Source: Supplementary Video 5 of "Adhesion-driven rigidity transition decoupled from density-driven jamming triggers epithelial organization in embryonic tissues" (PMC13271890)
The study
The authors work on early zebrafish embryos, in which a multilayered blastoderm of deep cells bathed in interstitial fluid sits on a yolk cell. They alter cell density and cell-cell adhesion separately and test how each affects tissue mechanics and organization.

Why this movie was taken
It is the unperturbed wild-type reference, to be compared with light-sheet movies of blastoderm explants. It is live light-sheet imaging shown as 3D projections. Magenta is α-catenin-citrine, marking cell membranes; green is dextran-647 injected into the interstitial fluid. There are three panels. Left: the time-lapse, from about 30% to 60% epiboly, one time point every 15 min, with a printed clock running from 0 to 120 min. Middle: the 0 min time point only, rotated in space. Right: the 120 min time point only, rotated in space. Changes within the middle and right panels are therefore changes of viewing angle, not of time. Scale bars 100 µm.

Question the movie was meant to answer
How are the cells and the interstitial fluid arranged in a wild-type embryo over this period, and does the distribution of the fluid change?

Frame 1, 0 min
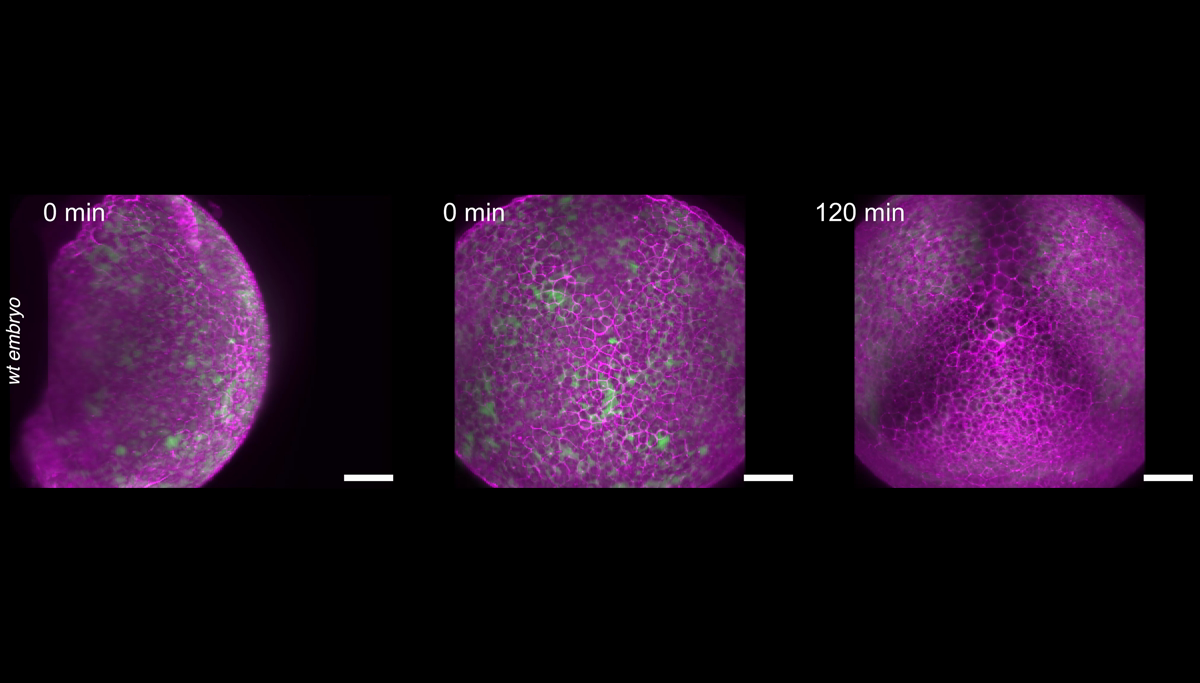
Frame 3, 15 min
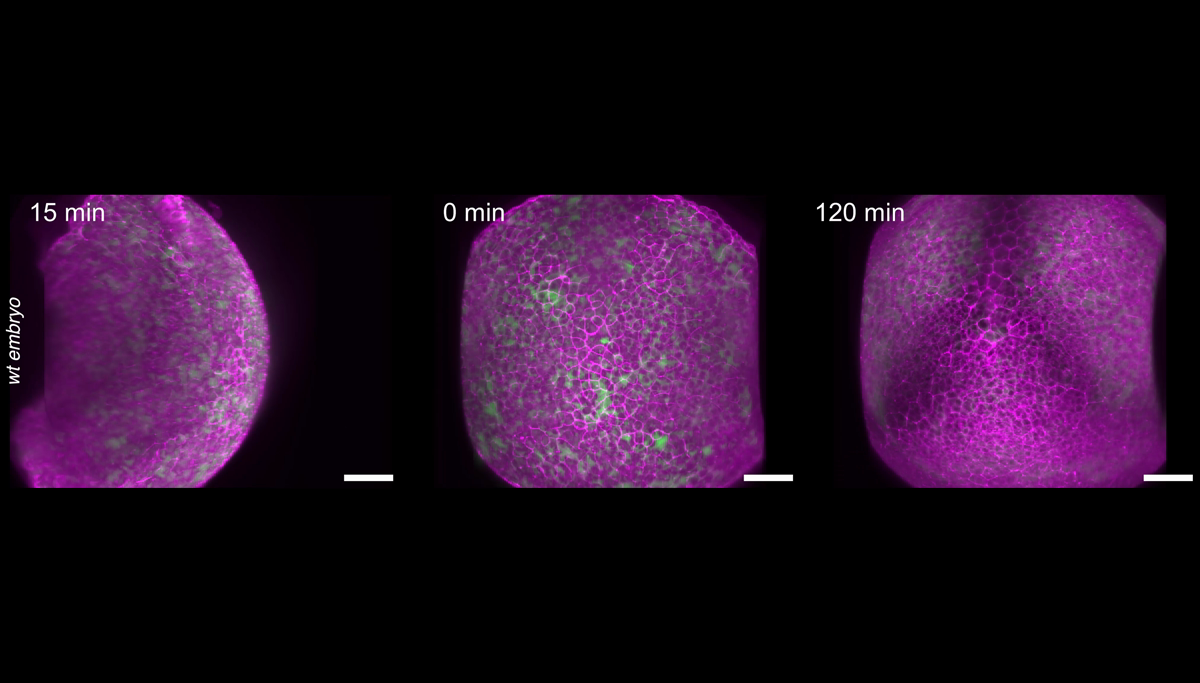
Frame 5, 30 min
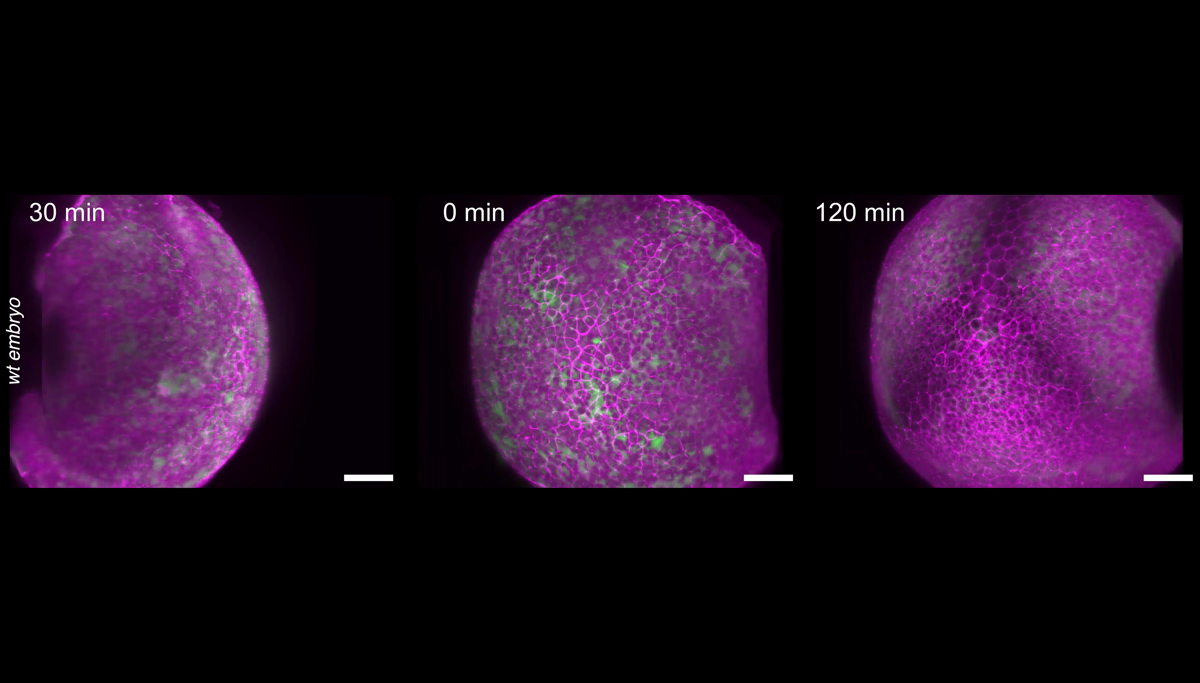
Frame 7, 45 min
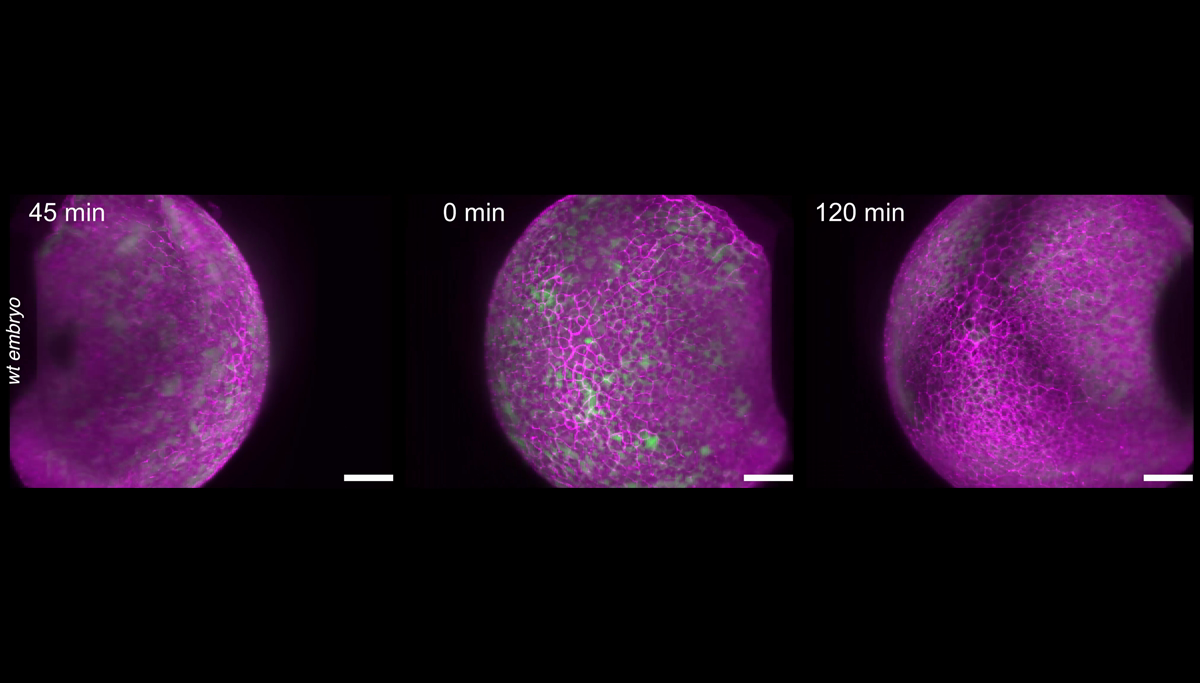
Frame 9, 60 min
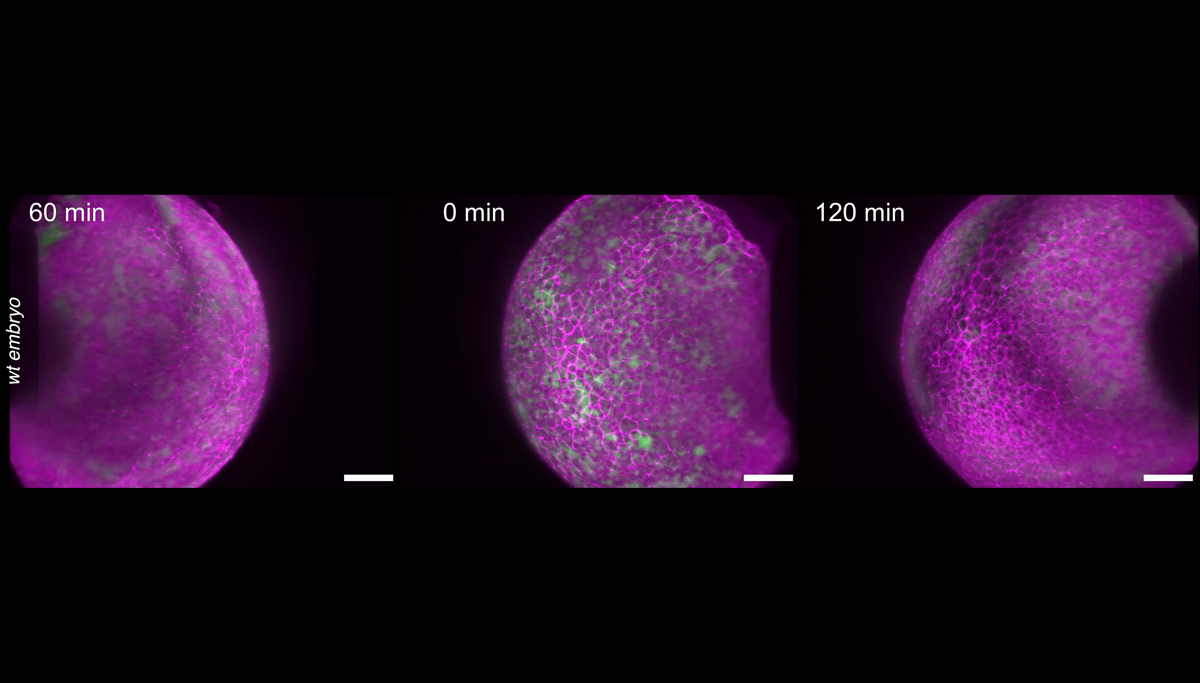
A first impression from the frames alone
Fluid-poor tissue is a one-sided wedge, not a disc around the pole. The frames show that the dextran-poor, strongly α-catenin-outlined region at 120 min is a triangle. It widens toward one side of the embryo and reaches its border, where dextran stays low. The fluid-rich territories are the two sectors flanking it on the other side. The notes describe a centre and flanks, but the sector shape suggests a broken radial symmetry. By inference, packing or adhesion could differ around the circumference, for example along the dorsoventral axis as gastrulation begins. In other work, convergence movements and adhesion differ around the gastrula margin. The axis is not marked here, and directional illumination or view fusion could produce sectors.

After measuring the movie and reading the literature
Fish embryo's bright fluid lies deep in flanks
In one wild-type zebrafish embryo at about 60% epiboly the fluid dye is uneven around the embryo, but the bright side sectors come from a deeper layer (139 of 153 measured patches) than the dim central cap (1 of 135), so the "fluid-poor wedge" does not show that cells are packed differently around the circumference.

First, what could not be tested: there are no optical sections, lineage or axis markers, second wild-type embryo, or turned mount. Everything below concerns one embryo, and the causes are inferred.

The first reader saw a dextran-poor wedge between fluid-rich flanks at 120 min and suggested that packing or adhesion varies around the circumference. The departure from a centred disc is real: bright flanks begin about 19-28 degrees from the apex, while the lower side sectors stay dark much farther out. The shape was overstated. The lower centre recovers toward flank brightness and a bright band follows the bottom rim; the minima are two lower arms and an upper neck. Tighter packing was not shown.

The panel shows one volume from several angles, so each pattern's shift gives its depth. At 120 min the fluid pattern lies more than 15 um below the membrane pattern in 139 of 153 usable flank patches, on both sides, but in 1 of 135 patches of the dome and lower wedge. At 0 min the division is absent: 29 of 114 and 19 of 124. Patches overlap, and the rotation angle is fitted rather than given. Larger-angle tracking agrees on the right (19-40 um) but largely fails on the outer left, where the few matches are shallow. The neck and bottom rim are mixed. The bright and dark regions are therefore different layers, and their brightness cannot be compared as packing at one level.

I infer, at about 60%, that internalised mesendoderm in deep fluid makes the flanks, and that the dome is the cap it has not reached. Scattered cells in continuous fluid fit, and animalward migration is known. Against it, the dark lens in the side view moves and widens slightly from 90 to 120 min rather than closing.

Optics contribute. Magenta dim arms have similar azimuths at 0 and 120 min (r = 0.76), as expected of shading fixed in the mount, or of a fixed structure in a stationary embryo. The green pattern is new (r = -0.05), but shading could still bias which depth dominates.

The paper uses this embryo as its no-lumen reference in Fig. 5b; Extended Data Figs 5 and 7 and the passages read do not discuss sectors. Dextran around internalising cells has been imaged before, and a remembered, unretrieved study reports fluid relocating to the yolk boundary. The finding is a probable view of known gastrula layering, with a modest open question about deep lateral fluid.

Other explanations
1. Circumferential difference in packing or adhesion (first reader), about 10% as main cause. For: the cap's green is lower than at 0 min (19-49 versus 58-112 at 10-20 deg), though dye dilution or bleaching was not excluded. Against: wedge and flank signals come from different depths; tighter packing not demonstrated.
2. Illumination or fusion shadow as main cause, about 20%; as a contributor, about 70%. For: magenta dim arms recur at similar azimuths (r = 0.76); upper neck dim in both channels; a shadow hiding shallow or deep signal could also change which depth dominates. Against: green sectors are absent at 0 min; lower arms stay low in green/magenta (0.18-0.24 versus 0.38-0.46 in most of the flanks), although the two wavelengths may attenuate differently. An embryo-fixed structure would give the same 0/120 match.
3. Dorsoventral pattern (compact axial tissue as neck, loose lateral mesoderm as flanks), about 10% separately, and compatible with the best explanation. For: bilateral flanks. Against: the neck shows only large surface cells over dim tissue, and its depth is mixed (8/18 patches); no axis marker.

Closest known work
Nearest opened: PMC9473572 (passages), light-sheet tracking of internalised mesendoderm moving from margin to animal pole; same inferred movement, no fluid map. PMC5450835 (passages): dextran-labelled interstitial fluid around internalising prechordal plate cells at the dorsal margin; same label, similar stage, no whole-cap map. PMC8481280 (passages): dorsoventral strain differences from 80% epiboly, no fluid. PMC8055543: title and abstract only, blastoderm rigidity. What is left as new relative to these: the sectored, depth-separated dextran pattern over the cap in one embryo. From memory only, not found in checks: Huljev et al. 2023, prechordal plate migration relocating fluid to the yolk boundary; it would probably be the closest and would reduce novelty further.

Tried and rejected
Spectral spacing as a packing test: uninformative. Closing-front kymograph: came out against simple closure, so no front speed is claimed. Three-step tracking of the left flank: too few matches, replaced by single-step tracking, both reported. Upper neck as axial mesoderm: not supported. Explant and mannitol movies as repeats: lumens dominate. Frame differences show 9 distinct views among 18 file frames.

